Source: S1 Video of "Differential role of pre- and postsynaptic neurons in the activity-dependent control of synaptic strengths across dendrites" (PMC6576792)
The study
The authors combine patch-clamp recording with live imaging of rat hippocampal neurons in dissociated culture (and, elsewhere, mouse slice cultures) to ask how the strengths of individual synapses are arranged across incoming axons and dendrites.

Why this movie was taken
Two presynaptic neurons contacting the same postsynaptic neuron were patched. Both were first stimulated together (40 action potentials, 20 Hz) in FM4-64, a dye taken up into recycling synaptic vesicles, and surface dye was washed off; the signal reports dye held in presynaptic boutons. Each presynaptic cell was then stimulated separately, one after the other, to assign boutons to one input or the other. Left panel: input 1 stimulated; right panel: input 2 stimulated. The display appears inverted, so darker means more signal. One image per second; after 5 baseline frames, 600 action potentials at 10 Hz were delivered. The file has 24 frames, shorter than the 60 s train at that rate, so playback timing is unsure. No scale bar.

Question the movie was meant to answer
Does the FM signal change when each input is stimulated, and if so, at which spots and when?

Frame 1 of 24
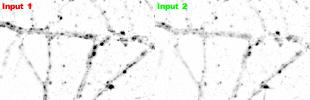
Boutons of two patched hippocampal axons are at rest here, holding FM4-64 in vesicles that recycled during the joint loading train. Normally an action potential opens presynaptic calcium channels, a vesicle fuses, and its membrane is retrieved by endocytosis. Dye present during retrieval becomes trapped in the new vesicle. After washing, renewed firing should let it escape, so a bouton that dims during one neuron's train probably belongs to that neuron. How much dye is lost, and how fast, reflects how many labelled vesicles fuse.

In this baseline frame, compact FM4-64 puncta sit along branching neurites, with an intense cluster just below a branch point and others strung along the neighbouring oblique process. These are probably loaded boutons, some perhaps several merged together. The fainter, continuous label along the shafts is more likely dye left in surface membrane or nonspecifically bound, and should not respond to firing.

Both panels show the same network, but the input 2 baseline already has less signal, notably in puncta on the long process just before the branch point. If input 1 was stimulated first, those boutons may have emptied during its train; bleaching, slow dye loss or different display scaling could also contribute. The strong puncta retained in both panels remain unassigned.

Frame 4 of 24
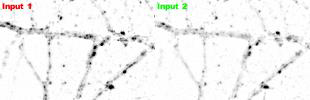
The boutons of both inputs are still holding their FM4-64: none visibly empties over these four frames. The pair just below the branch point, the single bouton beside them and those on the oblique process keep most of their signal. This fits the pre-stimulus baseline, if each movie frame is one recorded image. Without evoked spikes, calcium channels at the terminals mostly stay closed, and occasional spontaneous fusion would release too few labelled vesicles to show in a few seconds.

Beneath this stability, total signal slips by about 3 to 4% in each run, spread over loaded puncta and shafts. Bleaching or washout of surface dye would do that, and it sets a slow background of roughly 1% per frame, so a sharp, bouton-specific drop later would point to evoked release. Such loss could add up over a whole run, but a uniform loss would not readily explain why, at the input 2 baseline, puncta just before the branch point are nearly gone while those below it persist.

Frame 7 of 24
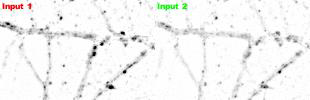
Evoked release has begun, and the two axons empty different boutons. In the input 1 run, puncta on the long process just before the branch point start losing FM4-64 at frame 6 and blur into the shaft label by frame 7. So do others farther back on this process, along the side branch descending from its middle, below the bright pair, and right beside the bouton beyond the branch point. The pair, its single neighbour and the bouton beyond the branch hold their dye. In the input 2 run these four do the reverse, fading sharply over the same two frames, along with part of the cluster at the lower end of the oblique process and puncta toward the far end of the long process. By frame 7 each axon's boutons are down to about 55 to 60% of baseline.

Onset right after five baseline frames fits spike-driven calcium entry and vesicle fusion, and the selectivity argues against bleaching or focus drift. It also supports input 1 having already emptied its boutons before the input 2 run. The strong punctum midway along the oblique process shows no step in either, so it may be a weak releaser or trapped dye. Uncertain frame spacing precludes release rates.

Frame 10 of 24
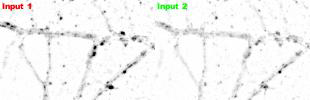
Release has moved from a fast phase into a slow tail, with the division between the two axons unchanged. In the input 1 run, that axon's boutons go from about 55% of baseline at frame 7 to 37% at frame 10. The small punctum below the bright pair merges with the shaft label, while the pair, its single neighbour and the large lower cluster on the oblique process stay loaded. In the input 2 run, the pair and neighbour had already lost most of their releasable dye by frame 7 and now change little, leaving a faint residue. One punctum farther beyond the branch is slower, losing about as much again over these frames.

The flattening probably means that most releasable labelled vesicles are spent, with later fusions increasingly involving undyed ones. The residue could be vesicles that do not fuse, or membrane dye.

In other hippocampal cultures loaded with 40 spikes, a second 40-spike train released only about 37% of the dye that could be driven out (PMC4560786). Here boutons lost well over half of theirs in the first two images of stimulation, which would be at most about 20 spikes at one image per second. So steep a drop suggests that the movie skips images, although strong releasers could also contribute.

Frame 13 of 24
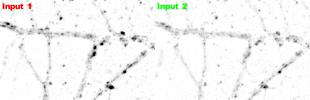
Neither axon visibly empties any further boutons over these frames, so both runs have reached a near-plateau. In the input 1 run, the pair below the branch point, their single neighbour, the bouton beyond the branch point and the large lower cluster on the oblique process all keep their FM4-64. In the input 2 run, the pair, neighbour and beyond-branch bouton stay at their faint residue. The lower cluster has emptied only in part, keeping a compact punctum, so input 2's terminals there probably lie beside another axon's bouton or a deposit of trapped dye.

If the train is still running, the loaded boutons in the input 1 run show that firing this neuron does not drive appreciable release from input 2's terminals. Recurrent excitation, common in such cultures, is therefore probably weak or blocked here, which makes the bouton assignments more secure.

The punctum midway along the oblique process again loses dye only at the slow background pace in both runs. That makes a merely slow releaser less likely, and favours trapped dye or a bouton of a third, unstimulated neuron that took up dye during loading.

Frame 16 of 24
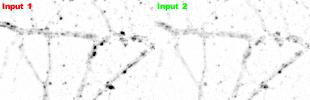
Neither axon shows a new step of FM4-64 loss over these frames, so both plateaus hold apart from a slow, general dimming. In the input 1 run, the pair below the branch point, their single neighbour and the large lower cluster stay loaded. In the input 2 run the pair, the neighbour and the cluster's remnant keep their residual signal.

A nearly flat floor is what the protocol should give. Forty action potentials label only part of each bouton's recycling vesicles, and 600 are used in hippocampal cultures to draw out the whole functional recycling pool (PMC4560786). Vesicles re-forming now would be unlabelled because external dye was washed off, so flat signal does not mean that release has stopped. The residue is therefore probably mostly nonreleasable label, and the drop from baseline, rather than the remaining intensity, is the better guide to each bouton's releasable labelled pool.

One weaker punctum on the far part of the long process behaves differently in the input 1 run. It barely stepped at onset, yet has lost roughly 40% by now and is still fading. It could be a low-probability terminal or dye leaving by another route, so it stays unassigned.

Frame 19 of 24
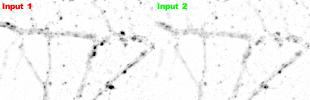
Both axons remain on their plateaus, with no bouton emptying in a new step. In the input 1 run, the pair below the branch point, their single neighbour and input 2's other boutons have together lost only about a tenth of their dye since the start. The same boutons lost nearly half of theirs within a few images of the onset of the input 2 run. Bleaching and passive leak, though present, are therefore too slow to explain that emptying.

The lower cluster on the oblique process keeps its compact remnant in the input 2 run, as before.

The pair and neighbour, which emptied together, suggest that input 2 forms several release sites along one short stretch. They may contact the same dendrite, but FM4-64 marks only the presynaptic side and cannot show which cell receives them.

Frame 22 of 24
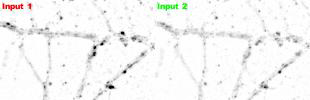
Both axons stay near their plateaus. In the input 1 run, the pair below the branch point, their neighbour and the bouton beyond the branch point remain loaded, while the stretch just before the branch carries only diffuse label. In the input 2 run, the pair, the neighbour and the bouton beyond the branch remain faint. The one clear late change is a punctum at the far end of the long process, at the edge of the field, which dims again around frames 20 to 21 of the input 1 run. Late release or a small movement could do this.

This late state of the input 1 run closely matches the input 2 baseline described earlier: input 1's boutons emptied, and input 2's main boutons within about 12% of the same level. That supports input 1 having been fired first, with little further loss from input 2's terminals between runs. Emptied boutons would not be expected to refill without external dye.

The two inputs intermingle on the same processes. Input 1 emptied puncta before the branch, below input 2's pair and right beside input 2's bouton beyond the branch. Input 2 emptied puncta toward the far end of the long process, among those of input 1. Boutons too weakly loaded to detect would be missed.

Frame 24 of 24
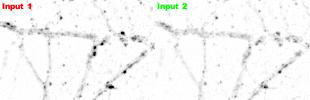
Neither axon visibly releases more FM4-64 in these last frames. In the input 1 run, the pair below the branch point, their neighbour, the bouton beyond the branch and the lower cluster end loaded. In the input 2 run the same sites end faint, apart from the compact remnant in the lower cluster. The punctum midway along the oblique process ends only about 15 to 25% dimmer in each run, all of it gradual, so neither input can claim it.

Input 1's boutons finish at about 28% of their baseline and input 2's at about 49%, while puncta that answer neither train keep about three quarters. The signal therefore fell in both runs, mainly just after baseline, at largely different boutons, as expected if each axon empties only its own labelled vesicles. The higher floor of input 2's boutons need not mean weaker release, since some sit on shaft label or beside unresponsive puncta and the brightest start near the display limit.

A strong punctum near the far end of the long process stayed loaded through the input 1 run but stepped down at input 2's onset, so it belongs to input 2. Dye loss alone cannot rank synaptic strength, which also depends on release probability and postsynaptic receptors.

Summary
Two axons loaded with FM4-64 in a joint train each empty their own boutons when fired alone. Normally, spikes open presynaptic calcium channels, labelled vesicles fuse and dye escapes. External dye was washed off, so newly re-formed vesicles are unlabelled.

Boutons of both axons held their dye through frame 5 (about 0 to 4 s at the nominal one image per second; true spacing is uncertain), apart from a slow general dimming of roughly 1% per frame. Release began at frame 6 in both runs. Input 1 emptied puncta along the long process before the branch point, on the side branch descending from its middle, below the bright pair, and beside the bouton beyond the branch. Input 2 emptied the pair, their neighbour, the bouton beyond the branch, part of the lower cluster on the oblique process, and puncta toward the far end of the long process. By frame 10, input 1's boutons were at about 37% of baseline and input 2's at about 55%. From about frame 11 to 24 both runs held a near-plateau with slow dimming, probably because most releasable dye was spent. Residual shaft label is probably membrane-bound dye.

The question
Yes, the FM signal falls during each input's run, at largely different boutons, starting at frame 6 after a nearly stable baseline. Frame 5 against frame 8 shows this best: input 1's puncta fade only in its run, while the pair and the bouton beyond the branch fade only in the input 2 run. In the input 1 run those input 2 boutons lose only about a tenth by frame 19, which argues against bleaching or general leak. The end of the input 1 run closely matches the input 2 baseline, so input 1 was probably fired first and little dye was lost between runs.

The movie answers clearly for the strong boutons, but only partly for faint puncta and mixed clusters. It cannot give release rates, because timing is unsure, or show that every bouton contacts the shared postsynaptic cell.

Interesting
1. The punctum midway along the oblique process shows no step in either run and only dims gradually, by about 15 to 25% in each. It could be a third neuron's bouton, a silent terminal or trapped dye. I am confident that it fails to respond, not why. Field stimulation or high potassium, then synapsin staining, would separate these.

2. The two axons interleave closely: an input 1 punctum empties right beside input 2's bouton beyond the branch, and another just below input 2's pair. Yet input 2's pair and neighbour also empty together, suggesting local clustering. Confidence is high for the intermixing, but moderate for clustering, since few boutons are visible. Filling both axons and the postsynaptic cell with different dyes, then testing spacing against randomised positions, would check it.

3. One weak punctum on the far part of the long process loses about half its dye through the input 1 run with little step at onset, more than typical unresponsive puncta lose. It could be a low-probability terminal, spontaneous release or local washout, so confidence is low. Repeating the run without stimulation, with and without calcium, would tell.

